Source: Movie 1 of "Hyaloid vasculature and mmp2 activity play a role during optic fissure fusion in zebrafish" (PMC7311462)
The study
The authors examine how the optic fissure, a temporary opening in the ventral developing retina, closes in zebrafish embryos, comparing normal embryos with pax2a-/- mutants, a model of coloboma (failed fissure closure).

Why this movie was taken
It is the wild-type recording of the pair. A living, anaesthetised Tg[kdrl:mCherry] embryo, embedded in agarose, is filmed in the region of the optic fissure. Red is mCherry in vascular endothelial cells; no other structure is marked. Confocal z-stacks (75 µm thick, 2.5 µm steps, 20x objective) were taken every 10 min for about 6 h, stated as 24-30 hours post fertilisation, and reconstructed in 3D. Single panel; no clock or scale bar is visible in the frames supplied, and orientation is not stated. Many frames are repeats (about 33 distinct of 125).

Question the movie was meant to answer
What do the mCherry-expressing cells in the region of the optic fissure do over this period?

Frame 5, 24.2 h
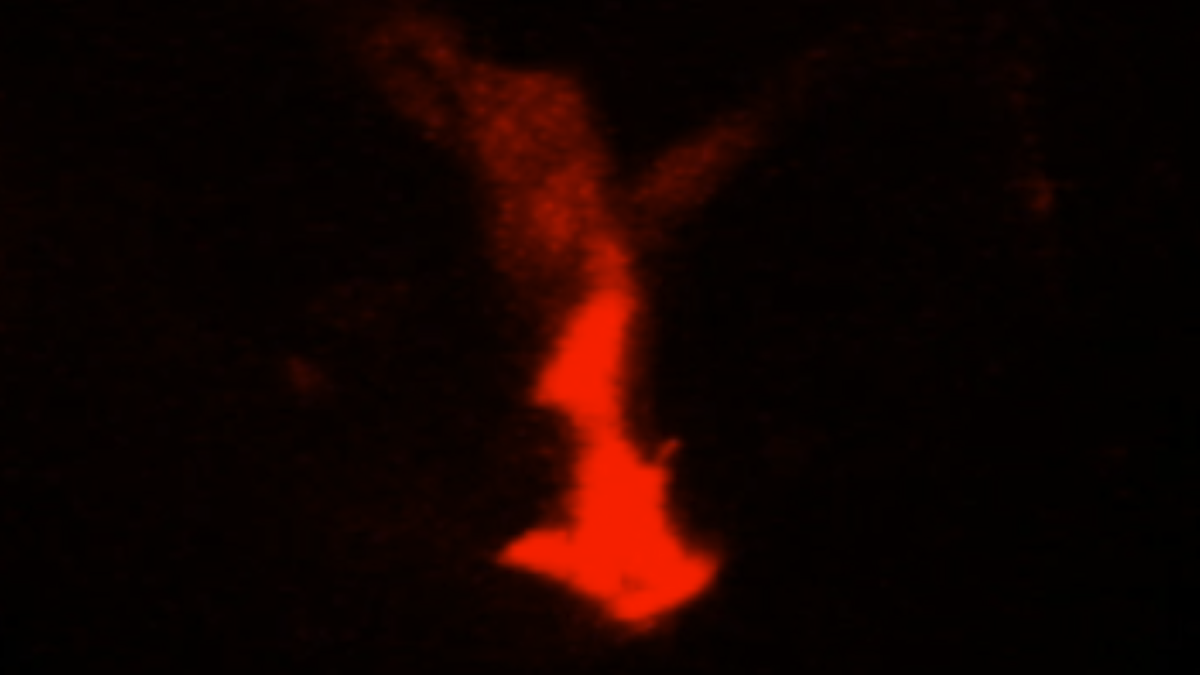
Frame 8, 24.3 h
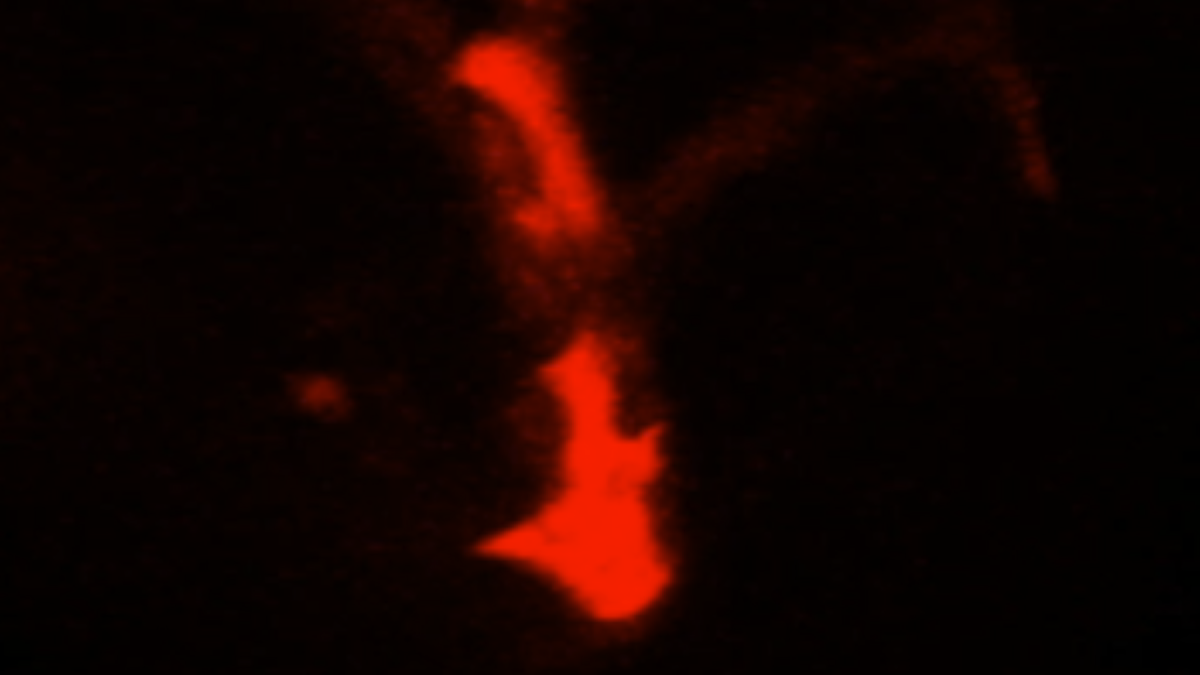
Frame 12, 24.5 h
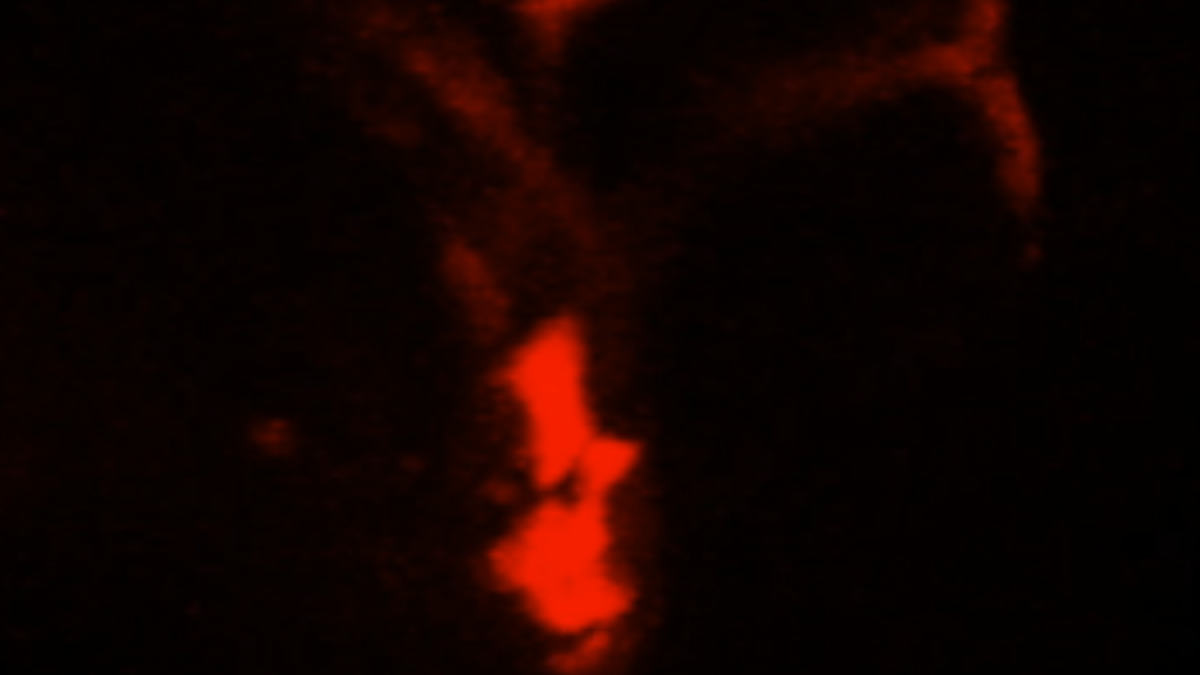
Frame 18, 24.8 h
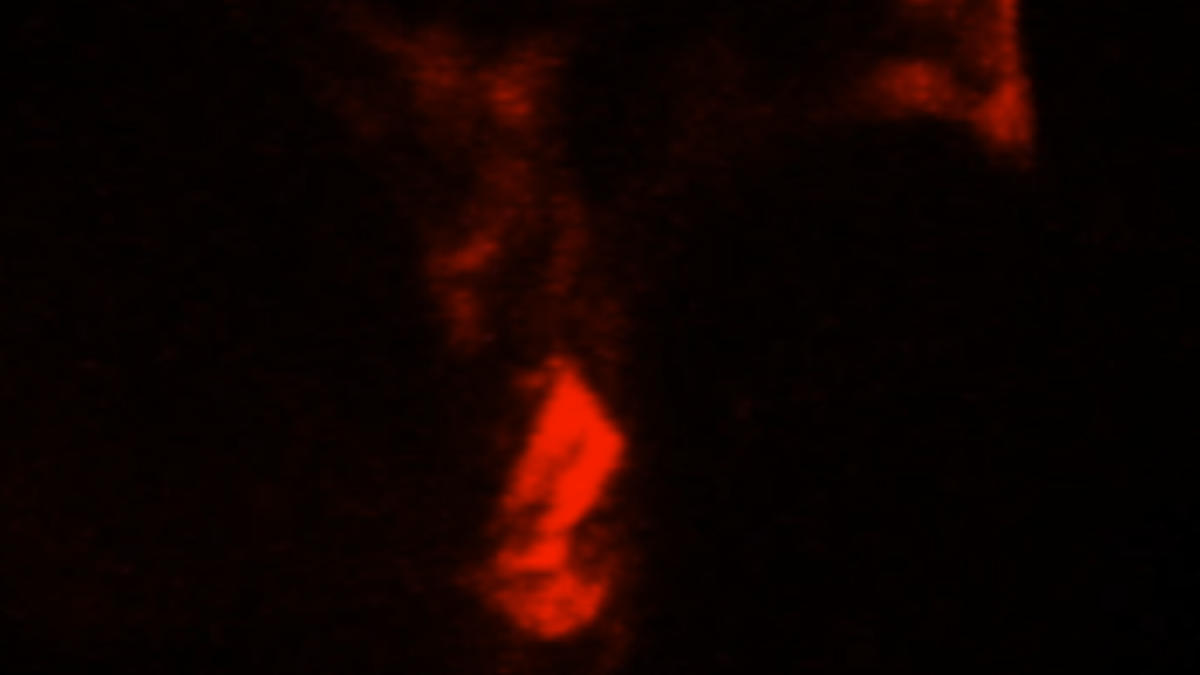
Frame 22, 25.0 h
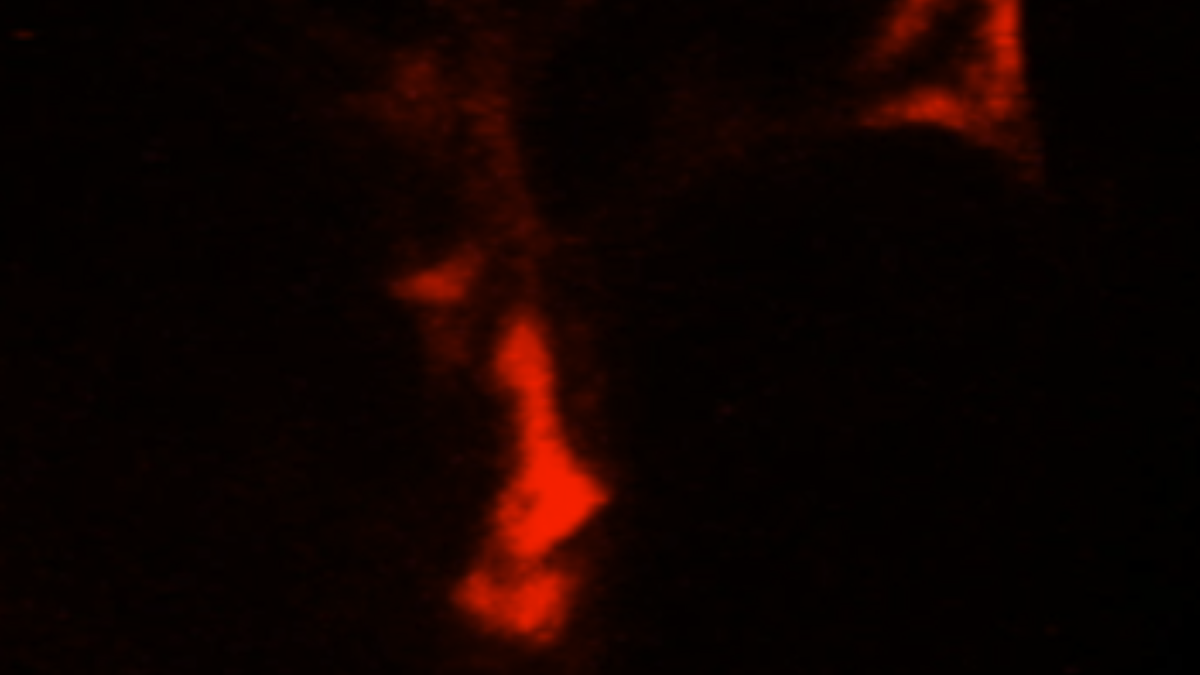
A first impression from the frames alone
One endothelial site at the fissure base holds position for nearly the whole movie while everything around it moves. Seen: the fine flank spike at 24.2 h, the blunt lobe at 24.5 h, the sharp corner at 25.0 h, the oval body at 25.5 h, the triangular cell at 26.0-26.7 h and the weak bar or spot at 27.5-30.0 h follow one another at almost the same place. Meanwhile the cord above breaks up, the far body moves back and forth, and the lateral vessel shifts toward the base. The notes treat these as separate events and credit stability only from 25.5 to 26.5 h. Inference: either one anchored cell stays at the fissure mouth and slowly flattens or loses signal, or this is a fixed gate, such as a narrow point, matrix attachment or junction with a superficial vessel, that successive cells occupy in turn. The two readings predict opposite things about how the fissure vessel is supplied.

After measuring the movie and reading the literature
Vessel signal lingers at the eye-fissure mouth
In what is very probably the pax2a mutant rather than the normal embryo, blood-vessel-cell signal near the lower end of the eye's fissure stays within about one cell width for two and a half hours while fading, but the other movie shows a shorter version of the same thing, and neither one cell nor attachment to the tissue is shown.

The claim was that one endothelial site at the fissure base holds position for nearly the whole movie. Two things needed for the stronger readings cannot be tested here: whether the spot is fixed to tissue, and whether it is one cell. No retinal margin or nucleus is labelled, and images are 10 min apart.

The file itself needed correcting. Five of seven pax2a-/- panels in Figure 2A match this movie's frames, and the wild-type row matches the other file. The embryo is very probably the mutant. There are 22 distinct images, and the panel match puts the end near 27:40, not 30:00.

A spot does persist. In 16 of 16 images from frame 22 to 121 a local maximum lies within 38 x 78 px, about a cell width. But automatic linking keeps it throughout only at 35 px or more; at 25 or 30 px no peak of 10 survives. The spot also drifts left late. Its signal falls to about a quarter while the lateral vessel brightens, so uniform bleaching does not explain the fading.

The first hour does not join on. Between frames 18 and 22 the edge jumps 48 px down, and registration explains only 12-14. Earlier, the region is a merged, largely saturated mass.

For frames 22-52 consecutive overlap is 0.37-0.65 in 8 steps, against 0.02-0.40 in 4 steps for a body that moves down the cord. That leans towards one cell without proving it. The moving body stays separate in 4 of 5 images. At frames 52-71 overlap falls to 0.23 and 0.12 and the shape becomes a bar, so a change of cell is possible there.

The control weakens the finding most. In the other movie a base peak holds within 32 x 26 px for 9 images, even at the strictest linking, and at the loosest for 15 of 16 images within 48 x 89 px. Persistence at the lower end is therefore not confined to this embryo, and one embryo per genotype cannot show a mutant effect.

The paper shows the spot in Figure 2A without comment and reports fewer cells passing. The nearest known work describes an endothelial trail reaching the ventral fissure at 20-23 hpf. What remains is a modest, unremarked detail: signal that lingers and fades near the fissure mouth, most simply the ordinary lower end of the vessel. The corrected genotype and clock are the more useful result.

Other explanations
1. Fixed gate used by successive cells, 0.3 over the whole span. For: IoU 0.23 and 0.12 at frames 52-71, change to a bar, a second body arriving beside the site. Against: the tracked second body is separate from the site body in 4 of 5 images (touching in frame 42), and no hand-over is seen.
2. Ordinary lower end or junction of the fissure vessel, 0.5; compatible with one cell. For: a held base peak also in MOESM1; a lateral tail; an endothelial trail from the ventral PMBC reaches the ventral fissure at 20-23 hpf. Against: no continuous connection seen at the site.
3. Pixel stability misstates tissue stability, 0.4. For: the vessel's lower edge moves 157 px and upper-field registration sums to about 80 px down in frames 22-121; late spot drifts left. Against: the shift may be vessel growth.
4. Bleaching or saturation alone, 0.05. Saturation hides the early structure, but the vessel brightens while the site fades. Focus loss is not excluded.

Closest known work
Nearest: PMC4406013 (passages opened): a trail of endothelial cells from the ventral PMBC reaches the ventral fissure, where the hyaloid artery enters, at 20-23 hpf. Same place and near stage; wild-type; no held cell in the passages read. What is left as new is only the 25:10-27:40 persistence and fading in one embryo.
PMC7311462 (source, opened): same movie; counts fewer cells, does not mention the spot.
PMC7215994 (passages opened): hyaloid vein as scaffold, and vessel remnants between unfused margins after BMP induction; later stage, other cause.
PMC5405983 (passages opened): optic vein joins optic artery, then transfers laterally; vessel level.
PMC5826230 (passages opened): superficial displacement of the hyaloid vessel at 34-46 hpf.
Searches returned no title or opening describing one held endothelial cell.

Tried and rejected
Whole-field registration: moving vessels drive it, so used only as a bound. Overlap tracking in frames 1-18: the mask is the merged cord, 14,944-29,079 px. Lowest CV as proof of a special site: rejected, since MOESM1's rows 100-310 are steadier (CV 0.17-0.26 by eye of the printed list 0.18-0.26) than the mutant site (0.30-0.34). My earlier statement that MOESM1 has no held body: withdrawn after a check. A check gave no output and was rerun as a check. Fig. 2A's 10 µm scale bar was not used, so no micron values are given.

